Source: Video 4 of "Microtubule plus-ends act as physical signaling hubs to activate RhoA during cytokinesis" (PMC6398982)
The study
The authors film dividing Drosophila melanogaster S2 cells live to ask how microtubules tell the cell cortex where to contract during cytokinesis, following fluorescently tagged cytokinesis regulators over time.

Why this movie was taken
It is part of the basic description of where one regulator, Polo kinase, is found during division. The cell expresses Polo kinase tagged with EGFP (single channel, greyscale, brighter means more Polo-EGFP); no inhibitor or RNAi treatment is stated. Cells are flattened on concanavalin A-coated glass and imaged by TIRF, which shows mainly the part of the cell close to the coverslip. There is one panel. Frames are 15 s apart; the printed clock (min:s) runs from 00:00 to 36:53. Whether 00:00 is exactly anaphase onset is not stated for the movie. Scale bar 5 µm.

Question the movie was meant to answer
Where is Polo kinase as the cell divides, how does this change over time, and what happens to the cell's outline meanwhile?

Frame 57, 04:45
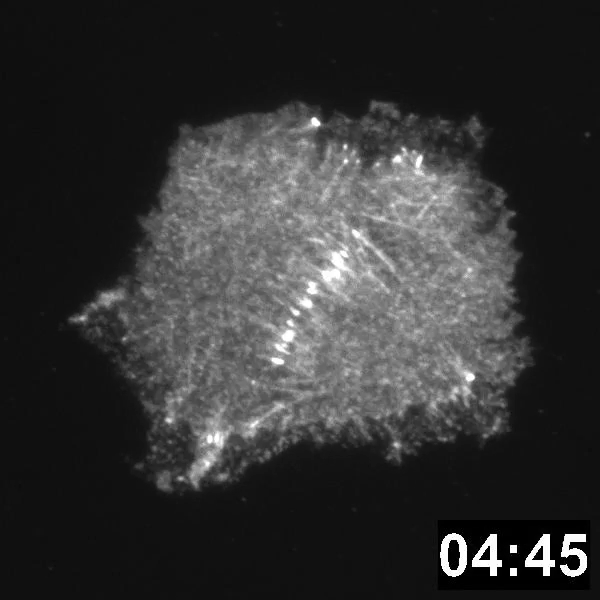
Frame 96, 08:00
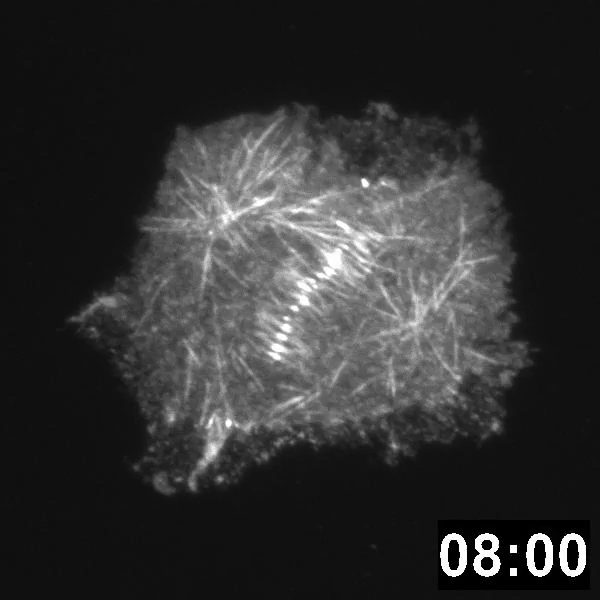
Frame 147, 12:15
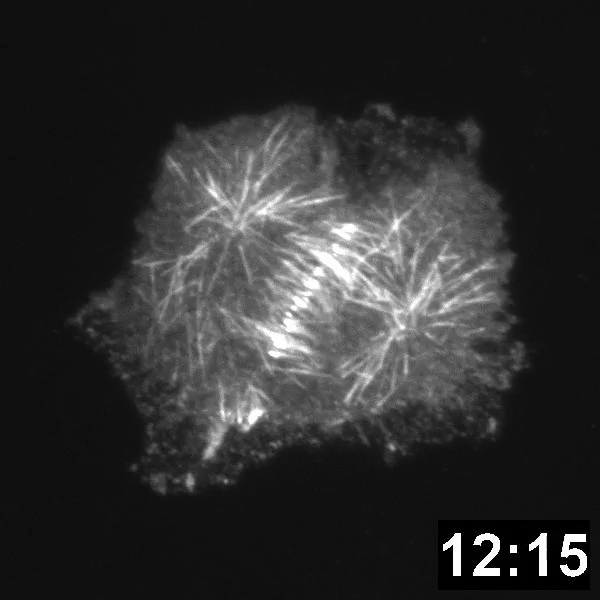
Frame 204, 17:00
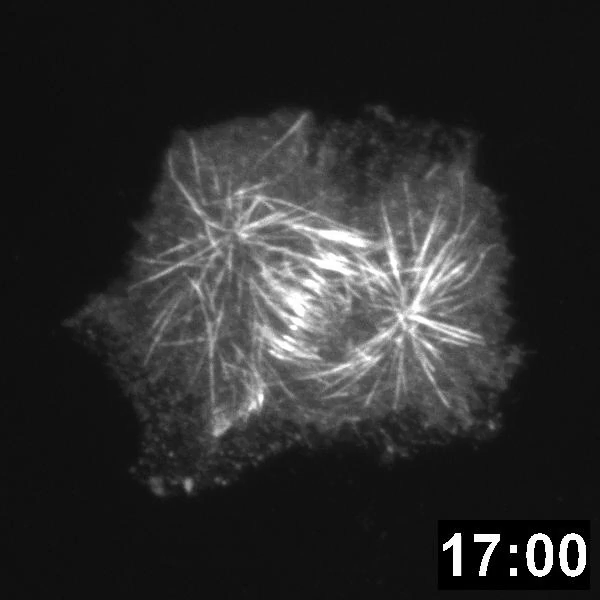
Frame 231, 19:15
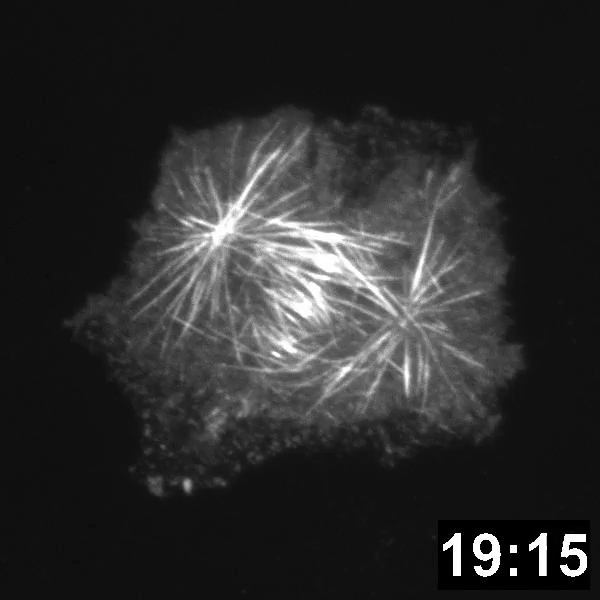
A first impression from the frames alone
Polo changes from tip-only to whole-fibre binding, and tip enrichment is lost at the poles first and the equator later. Seen: until about 04:45 Polo marks the midzone and bright peripheral spots, with few decorated fibres. From about 05:15 to 09:30 fibres become visible along their length. Over the same minutes most polar spots fade, while the equatorial ones persist to about 09:15 at one margin and until between 17:00 and 19:15 at the other. Later fibres reach margins mostly without caps. Inference: Polo may have two binding modes with separate timing, with a lattice mode (for example through Map205, known from other fly work) competing for the kinase or signalling the end of the tip mode. The equator would then be the place that resists the switch. Alternatively, fibres may only have settled into TIRF range.

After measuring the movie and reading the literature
Polo leaves microtubule tips and coats their lengths
In one dividing fly cell the kinase Polo first sits as bright caps on microtubule ends and later coats whole fibres, with caps lasting longest at one side of the cell's middle; the source paper already reports both steps, and what causes the change is untested here.

What is missing comes first: this cell has no tubulin, EB1 or Map205 test, so the cause of the change is open. The claim concerns one cell.

In that cell, bright Polo caps mark microtubule ends at the margin in the first minutes, and later whole fibres glow. Both are real. The cap signal peaks between 2 and 5 min; the fibre signal rises about threefold over background and more than twofold undivided. The right polar cap disappears between 5.50 and 6.25 min, the top equatorial caps by 9.25, and the bottom equatorial caps between 17.00 and 19.25.

Two parts need correcting. There is no sharp switch: coating begins near 5 min and reaches half its rise at 14. And 'equator later' holds at one of two equatorial margins; in the spot score the top one falls with the poles.

The other Polo movies give limited support. Caps fall by more than half in three of four, but two of these are perturbed cells. Fibre index rises in three of four after dividing by background; undivided signal rises in only one, where the neighbours' index also rose. None is both unperturbed and long enough for the late stage.

The idea that lattice binding strips Polo from tips is weakened twice. Caps remain on coated shafts at the bottom margin. And in the one MKLP1 cell examined, tips pattern to the equator while MKLP1 on the lattice stays weak and flat, 1.07-1.20 times adjacent background. The simplest account is a Polo tip pool behaving like centralspindlin and a separate lattice pool returning at mitotic exit. The paper's Aurora B inhibition, which removes Polo tips while its still retains fibres, fits this. Map205 is inferred from other work.

Fibres settling into the TIRF field remain a real contributor. In Video 2 astral microtubules are in range at 0-2 min and their visibility rises about 1.3-1.5-fold, but in a different cell with a different probe.

The source paper reports the finding from this movie: equatorial patterning by about 10 min, then Polo uniformly along microtubules in late telophase, as expected from interphase; Fig. 1F is this cell. D'Avino and colleagues earlier described midzone-first, then full-length Polo on the central spindle, and PP2A-Tws is needed for Map205-dependent loading. What remains new is timing detail from one cell, with no mechanism shown.

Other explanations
1. Lattice Polo competes tips away or signals their end, with the equator resisting (about 5%). Needs Map205 loss, not run. Against: MKLP1 tips pattern without rising lattice coating (1 of 1); caps persist on coated shafts at the bottom equator; polar half-loss 6.75 min precedes half lattice rise 14 min; the top equator does not resist. For: lattice rise starts (5.25 min) about when caps fall; Aurora B phosphorylation releases Polo from Map205 (quoted).
2. Fibres settling into the TIRF field as main cause (about 15%). For: Video 2 tubulin index rises about 0.27 to 0.35-0.40; asters come into view in the main movie at 7-9 min; undivided fibre signal is not up in 3 of 4 other Polo movies. Against: 1.3-1.5-fold there versus about 3-fold here, though different cells, probes and background; lattices in range early.
3. Bleaching or loss of soluble Polo exposing fibres (about 5% as main cause). For: it may explain the normalised rises in Videos 8 and 9, medians 77 to 45 and 62 to 47. Against here: undivided signal up over 2-fold.
4. Display artefact: unlikely; background steady near 16.

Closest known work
Nearest: PMC6398982 (source; opened): same cell, both stages stated. Left as new: only that coating starts near 5 min in this cell and that margins lose caps at about 9 and 17-19 min (1 cell).
PMC1894651 (D'Avino 2007; passages opened): Polo::GFP is biphasic, midzone first, then along the entire central spindle (14:00 frame); the late pool is Feo-independent and needs another MAP. Differs: central spindle, no astral tips.
PMC11682627 (2024; passages opened): Polo-GFP strongly on microtubules in telophase/cytokinesis, dependent on Map205 and PP2A-Tws. Differs: no plus-end caps.
PMC2559908 (Archambault 2008) and PMC4210448 (Kachaner 2014): not available; known only as cited in PMC11682627.

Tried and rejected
A whole-cell difference-of-Gaussian peak count stayed near 60-95 because fibre crossings count; replaced by a roundness-tested marginal score. My earlier 'repeats in 4 of 4' was by eye; measured, it narrows as stated. Video 14's rise is not proof because its neighbours' index rises too. Video 12's index fluctuates with no steady rise. An earlier statement that MKLP1 never coats fibres was too strong: it is weakly enriched (1.07-1.20) but does not rise. No matching Polo-on-tubulin measurement exists as a positive control. A step-like switch was not seen.

